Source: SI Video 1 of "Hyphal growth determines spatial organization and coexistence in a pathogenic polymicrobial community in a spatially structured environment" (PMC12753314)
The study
The authors grow a mixed community of two bacteria, Pseudomonas aeruginosa and Staphylococcus aureus, and the fungus Candida albicans, on open agarose surfaces and in small microfluidic boxes modelled on lung alveoli, and ask how spatial confinement affects the community.

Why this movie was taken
It is an example of the three-species community in the boxes, with the reference strains (P. aeruginosa PA01, S. aureus SH1000, C. albicans CAF2.1). Blue is P. aeruginosa (eCFP), green is S. aureus (eGFP) and red is C. albicans (dTomato), overlaid on brightfield; mixed colours mean overlapping signals. Single panel: one square box, 150 µm per side and about 8 µm deep, with walls at the top (closed end), left and right; the bottom side opens to the main channel, which is perfused with artificial sputum medium at 37 °C. 40x widefield imaging, one frame per hour; the printed clock runs from 0 to 23 h. No scale bar.

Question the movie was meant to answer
How do the three species grow, and where in the box is each one found over time?

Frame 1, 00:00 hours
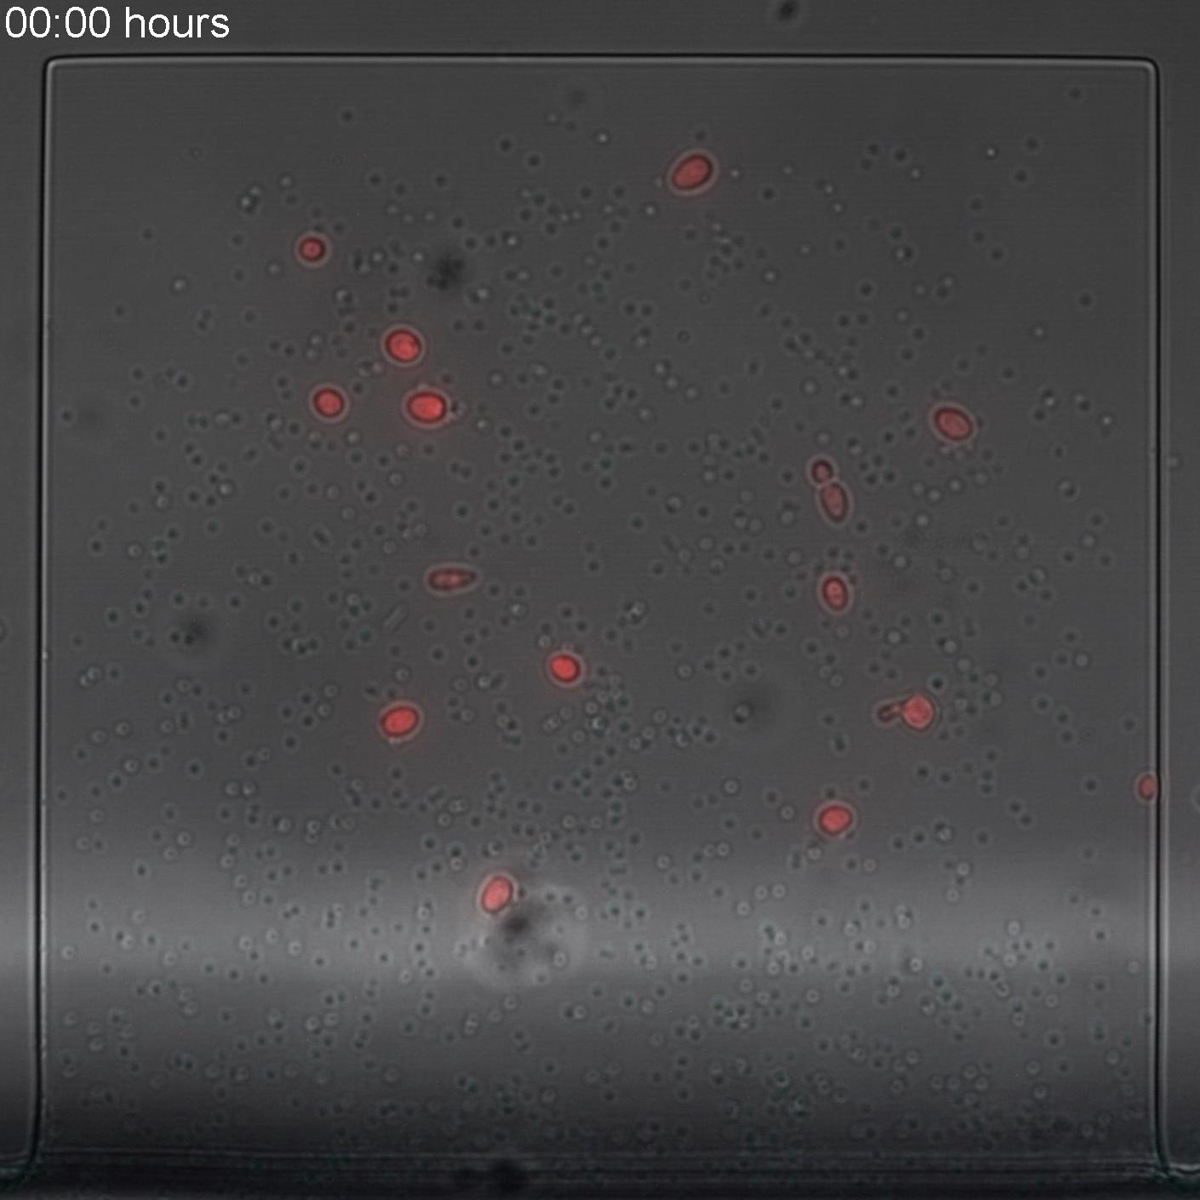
The box is a dead-end compartment shared by three microbes that differ in size, shape and motility. *C. albicans* grows as budding yeast but can switch to hyphae, favoured at 37 °C. *S. aureus* is a non-motile coccus that tends to form clusters, while *P. aeruginosa* is a flagellated rod. Sputum medium flows past the open side, so deep in the box, nutrients arrive and wastes leave mainly by diffusion, and growing cells can be pushed out only through the opening. In other work, *P. aeruginosa* inhibits *S. aureus* with respiratory toxins such as HQNO and pyocyanin, and also attacks *Candida* hyphae. The experiment asks whether confinement changes who grows and where.

The community is still sparse and unsorted. About fifteen dTomato-positive *C. albicans* cells, mostly single ovoid yeasts, lie scattered with open space between them. One carries an attached daughter, and another has a short projection that could be a bud or an early germ tube. Hundreds of bacteria-sized cells surround them, fewest near the closed end. Most look round, so many are probably *S. aureus*, but end-on rods would look similar, and eCFP and eGFP are too faint to assign most cells. No territories are established yet.

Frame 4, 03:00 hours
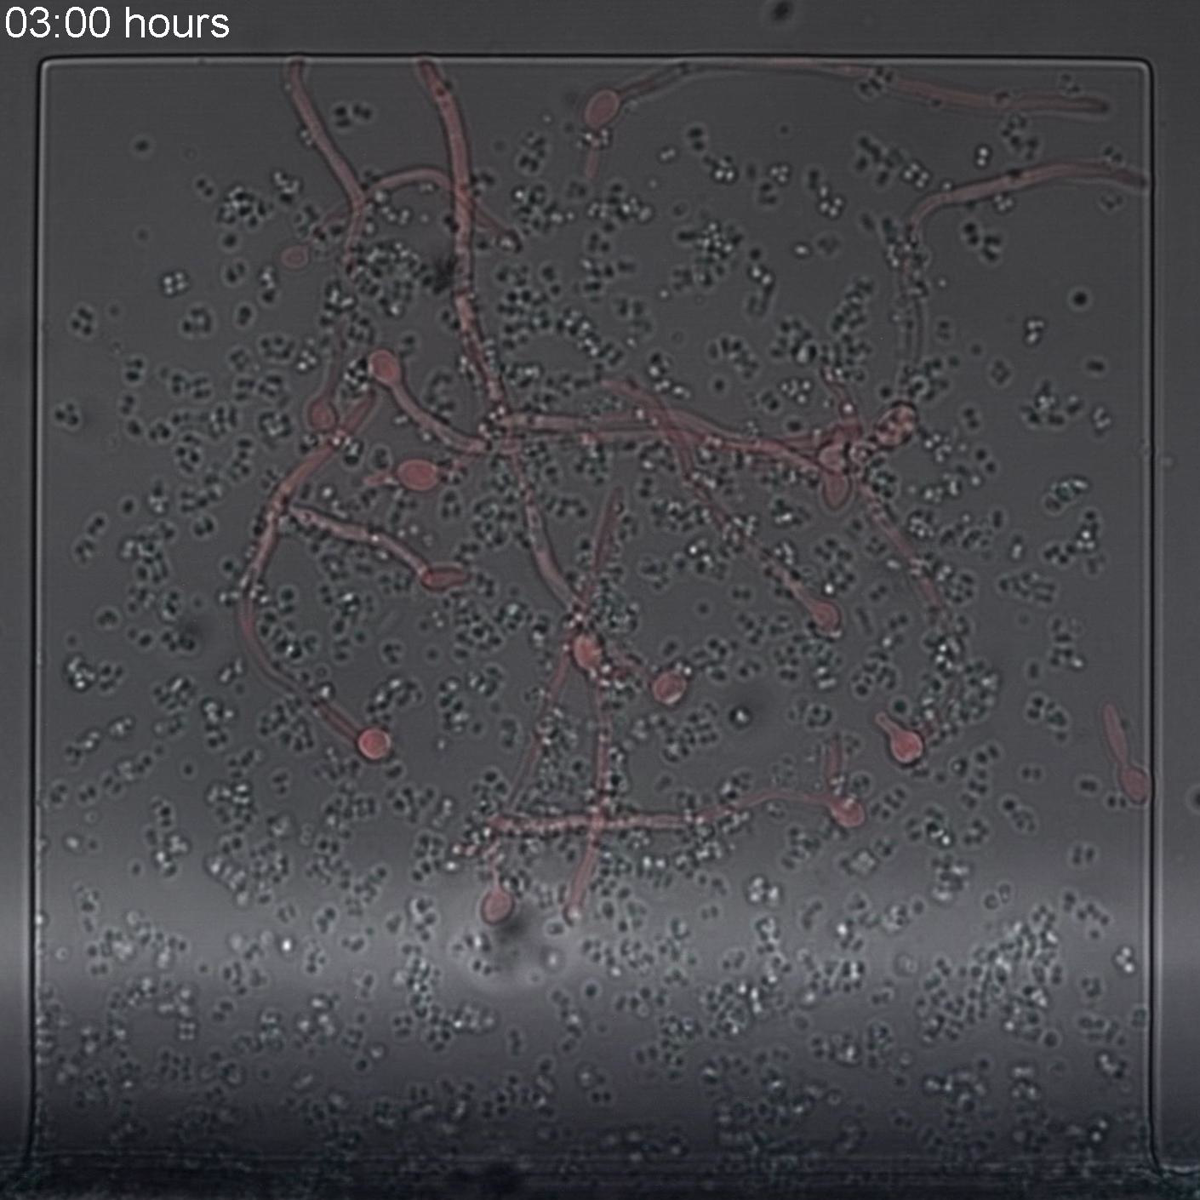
The *C. albicans* inoculum has switched almost entirely from yeast to hyphal growth, as expected in 37 °C sputum medium. Germ tubes appear on most cells within the first hour, then extend at roughly 20 µm/h by polarised tip growth, crossing into a loose network by 3 h. One hypha nearest the closed end meets the wall and turns along it, while its mother yeast shifts the opposite way, so the advancing tip probably pushes against the wall. Fading dTomato may reflect dilution through growing cell volume, though bleaching or display scaling could contribute.

The bacteria grow in place: scattered single cocci become pairs, then tetrads and small clusters, about two doublings. Tetrads fit *S. aureus* dividing in alternating perpendicular planes without separating, strengthening the earlier assignment. Many cocci now line hyphae; *S. aureus* can bind hyphal adhesin Als3, but chance contact is possible. *P. aeruginosa* expansion is not evident, and neither bacterium has excluded the fungus.

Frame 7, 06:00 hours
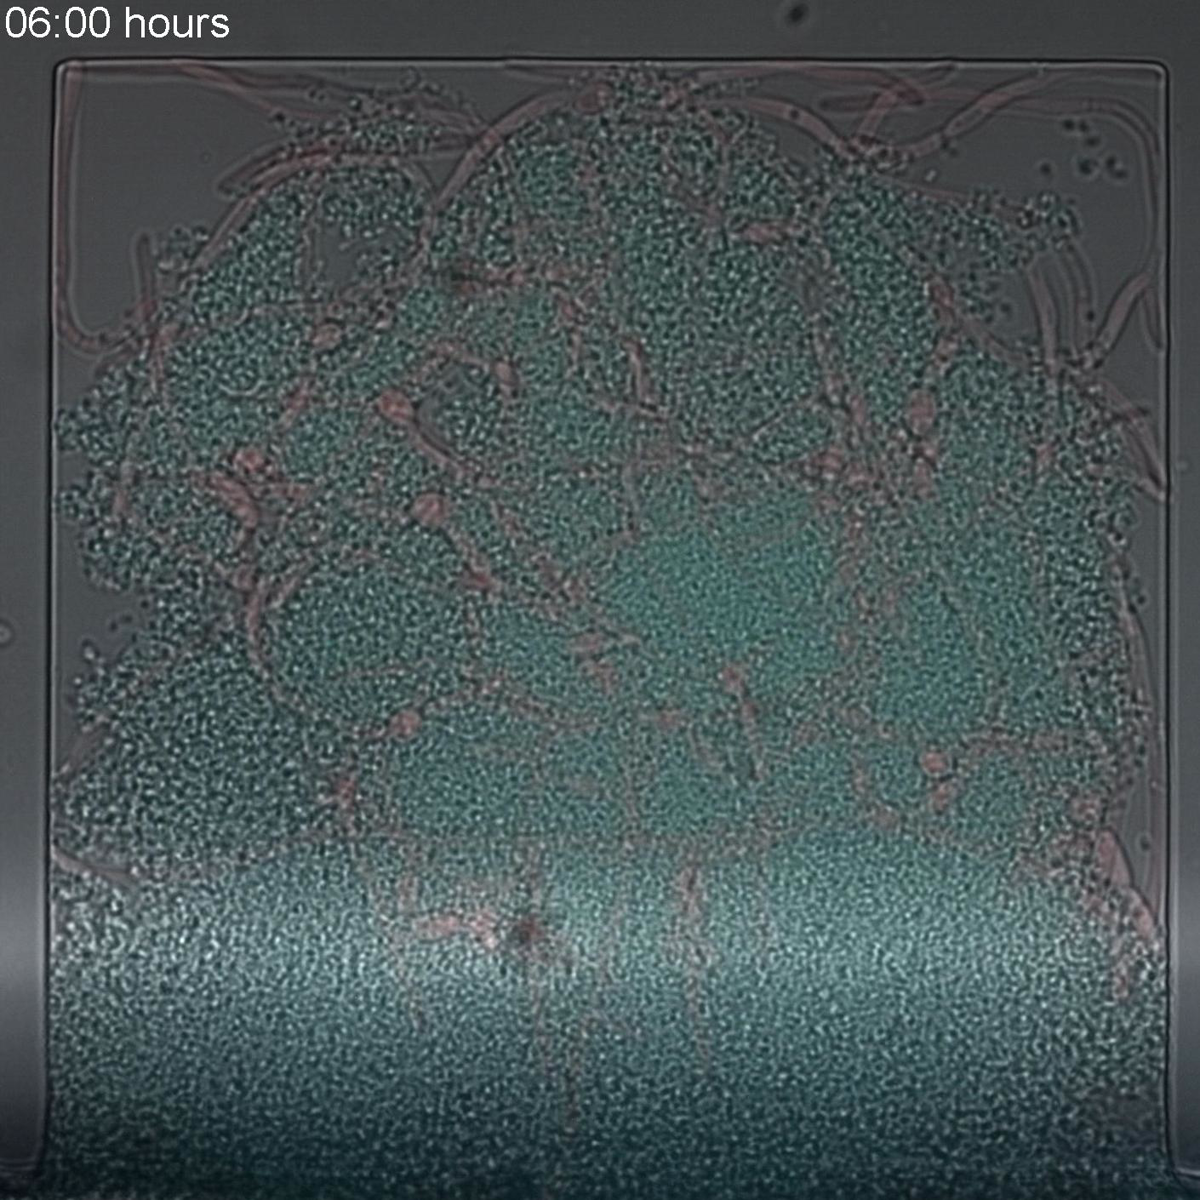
Bacterial growth now outpaces the fungus in volume: clusters of cocci, probably *S. aureus*, merge by 4–5 h and by 6 h pack the open half wall to wall. Their daughters stay together, so density builds from within. Both the centre and the zone toward the opening brighten most, and the centre loses single-cell detail, suggesting that cocci are stacking into the 8 µm depth. Resolved clusters of cocci carry both eGFP and eCFP-channel signal, so much of the latter is probably bleed-through from *S. aureus*. The mix shifts slightly toward eCFP near the opening, but without resolvable rods this does not show *P. aeruginosa* growth.

*C. albicans* keeps extending but is increasingly embedded, with bacteria filling the mesh between its hyphae. Its mother yeasts move as the mass thickens, so the swelling sheet probably pushes on the network. The closed-end corners still hold few bacteria, yet hyphae reach them, turning along the walls and bowing around the bacterial front. Tip growth thus colonises space ahead of non-motile cocci, which advance only by dividing and pushing. Neither partner visibly halts the other.

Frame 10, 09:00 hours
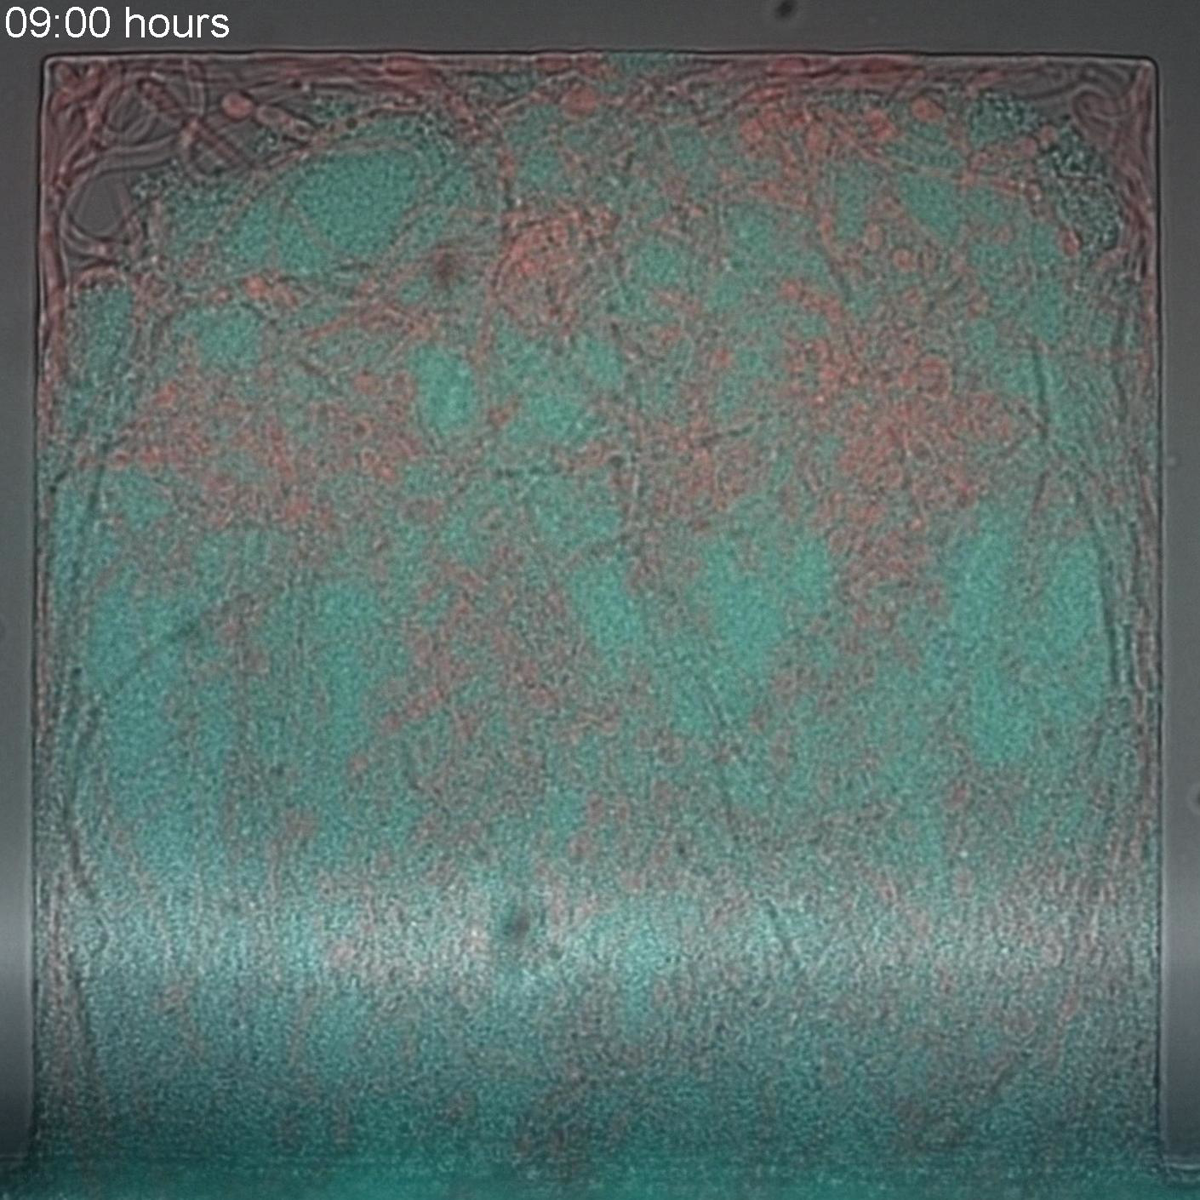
The community has gone from spreading to packing, and growth is now turning into outflow. Bacteria close the remaining side-wall gaps by about 8 h, and most clusters lose single-cell detail as they thicken into the shallow depth. Between 7 and 9 h the biomass two-thirds of the way to the opening moves outward at roughly 7–10 µm/h, while the deep half stays nearly still; lengthwise streaks in the outer half record that movement.

*C. albicans* now recovers ground. Its hyphae coil and bundle in the closed-end corners, where tips run out of room and bacteria remain scarce, and others run along the side walls. From 8 h, dTomato-rich patches also spread through the deep half, dividing the bacteria into compact *S. aureus* islands, and a fainter fungal lane runs outward between the central islands. Hyphal branching probably drives this, with lateral yeast too: round and ovoid cells appear within the patches and near the closed end. Rising dTomato weakens bleaching as the cause of its earlier fading, although display scaling could exaggerate the recovery.

The eCFP shift persists near one side wall and the opening, but without resolvable rods, *P. aeruginosa* expansion remains unproven.

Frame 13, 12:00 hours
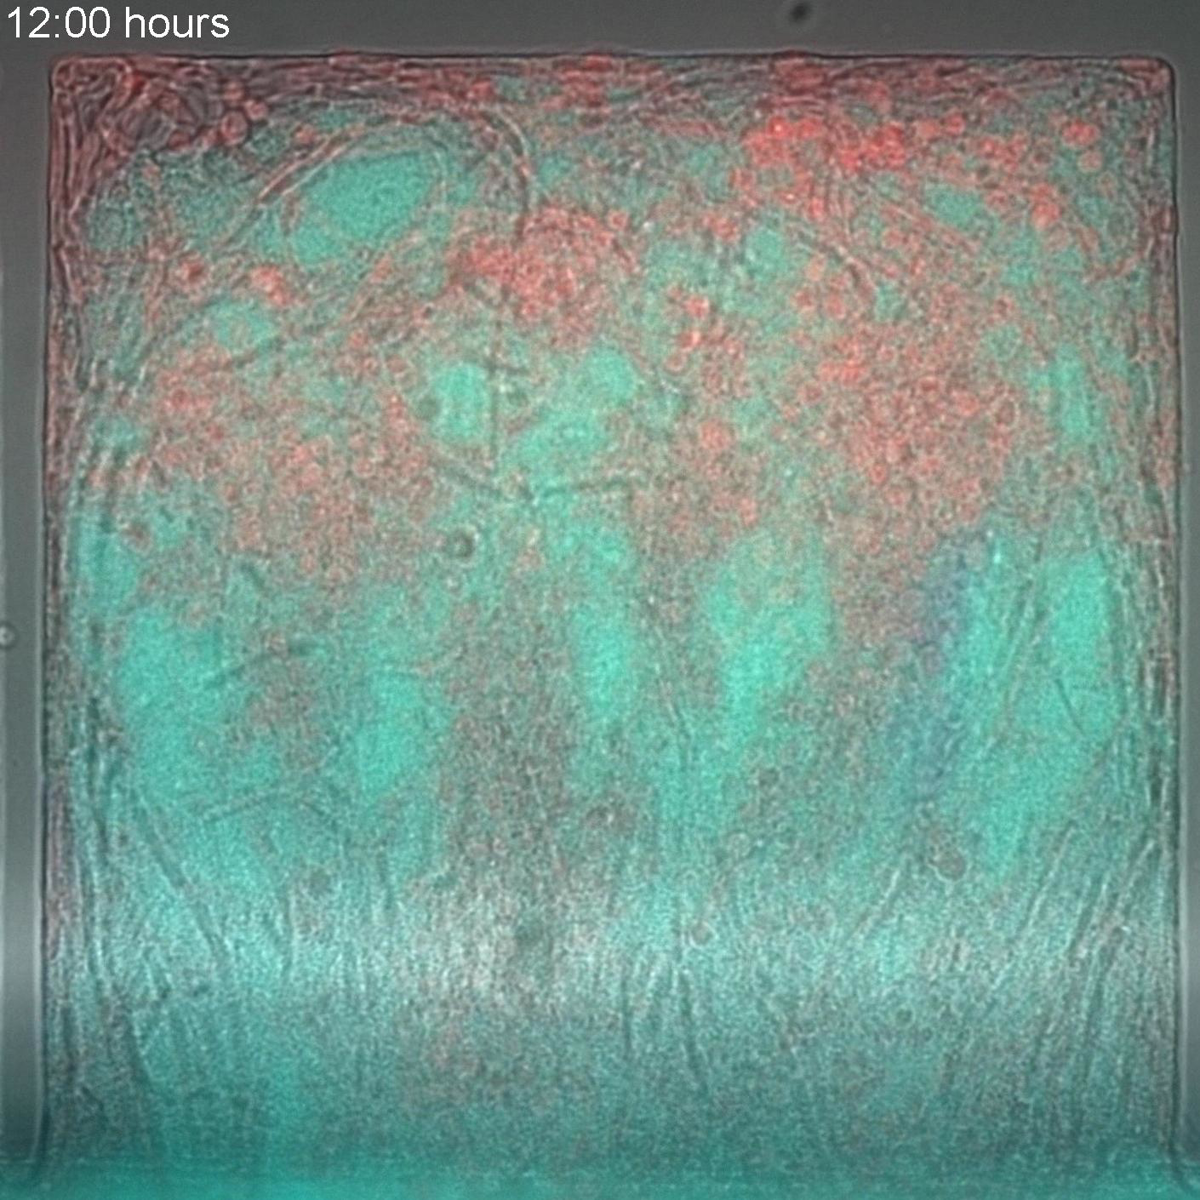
The packed community is sorting into territories. *C. albicans* consolidates in the deep half, where bright dTomato-positive round and ovoid cells multiply between 9 and 12 h, strengthening the case for lateral yeast budding from hyphae. In other work, the crowding signal farnesol inhibits filamentous growth (PMC5597792), which may contribute here. Hyphae and bacteria also fill the last open pockets in the closed-end corners. A fainter *Candida* lane persists down the middle of the outer half, separating the *S. aureus* lanes.

Bacterial islands near the closed end hold position, one ringed by curved hyphae: biomass there moves less than 1 µm/h. Farther out, movement rises steadily, to about 2–3 µm/h just beyond mid-depth and 4–7 µm/h two-thirds of the way to the opening, stretching islands into streaks and aligning hyphae outward. This fits growth-driven outflow in which each layer carries the biomass produced behind it, with most of that growth occurring in the better-supplied outer half.

An eCFP-rich, eGFP-poor strip emerges by 10 h and clarifies by 12 h, between a *Candida* patch and a bacterial island. This is the best evidence yet for a local *P. aeruginosa* lineage, though it remains small. Signals rise gradually, beyond the walls too, so intensity alone cannot prove growth.

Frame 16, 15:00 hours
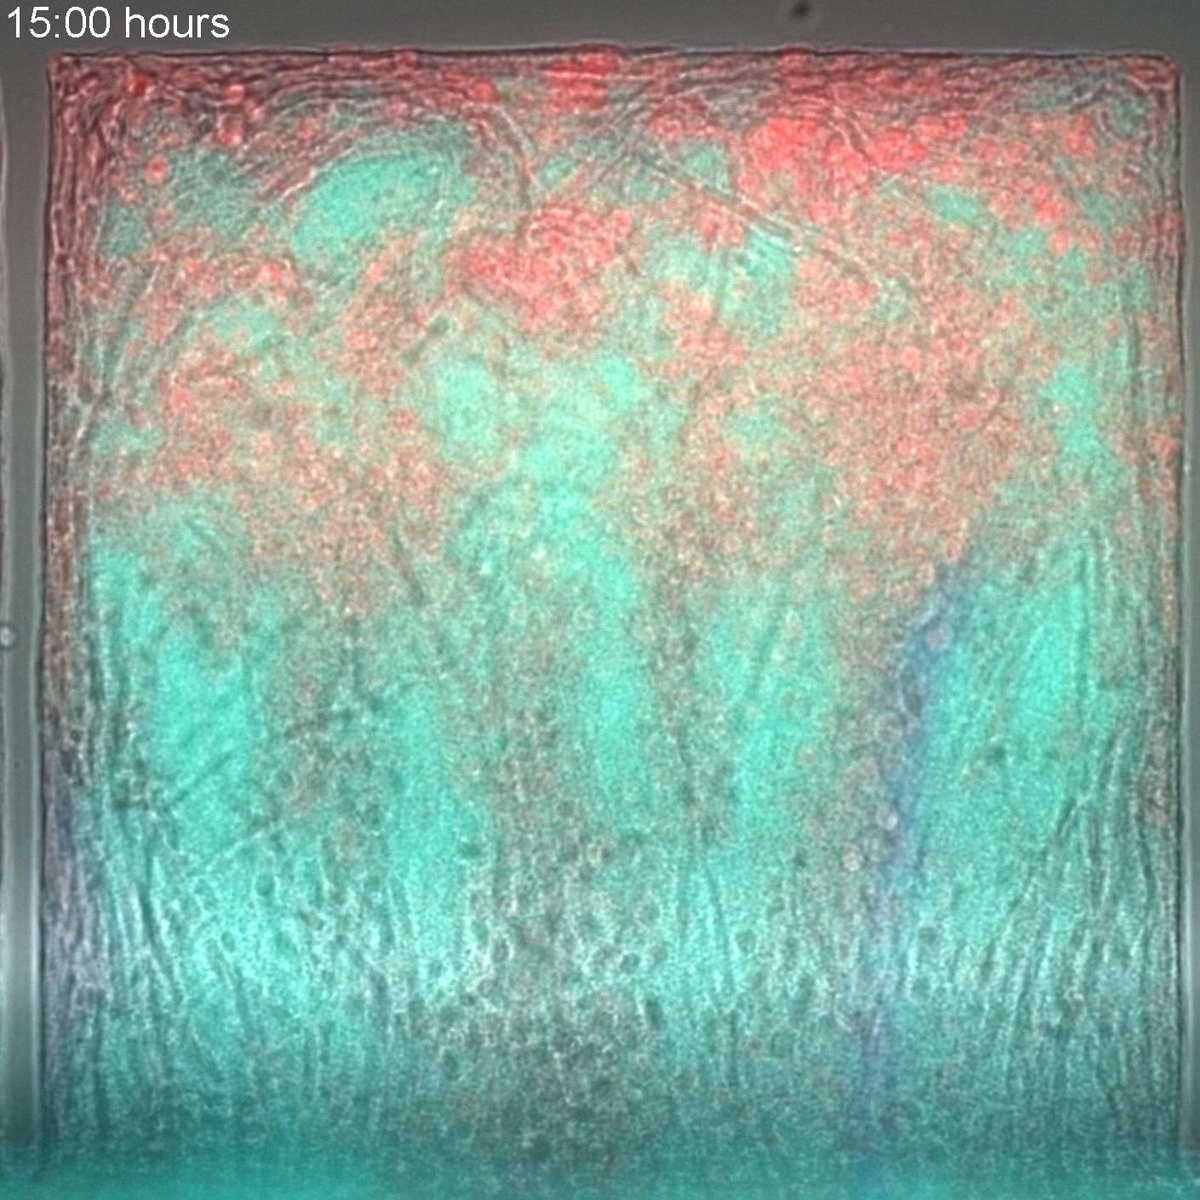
The packed community now behaves like a growing column with one exit, stretching its lineages into lanes toward the opening. The eCFP-rich, eGFP-poor strip shows this: its inner end stays near the *Candida* boundary, slipping only about 2–3 µm, while its visible outer end advances roughly 45–50 µm in 3 h and nearly reaches the opening. Biomass around it moves only about 4–8 µm/h, however, so outflow explains perhaps half of that advance; the rest is probably a thin, previously undetected outer stretch brightening. A second such strip appears along the opposite side wall from 13 h. These are probably *P. aeruginosa* lineages, although rods remain unresolved. Their narrowness suggests that crowding suppresses mixing by swimming, so growth and outflow carry them.

Neighbouring *S. aureus*-rich islands also lengthen, whereas the ringed island near the closed end barely moves. There, *C. albicans* yeast clusters persist and brighten in dTomato, though whole-field brightening contributes. Round, yeast-sized cells also become conspicuous toward the exit by 15 h, above all in the central *Candida* lane, but with weak dTomato. Some are probably exported yeast; faster growth near fresh medium could dilute their reporter. All three species appear to coexist, without visible bacterial clearance of the fungus.

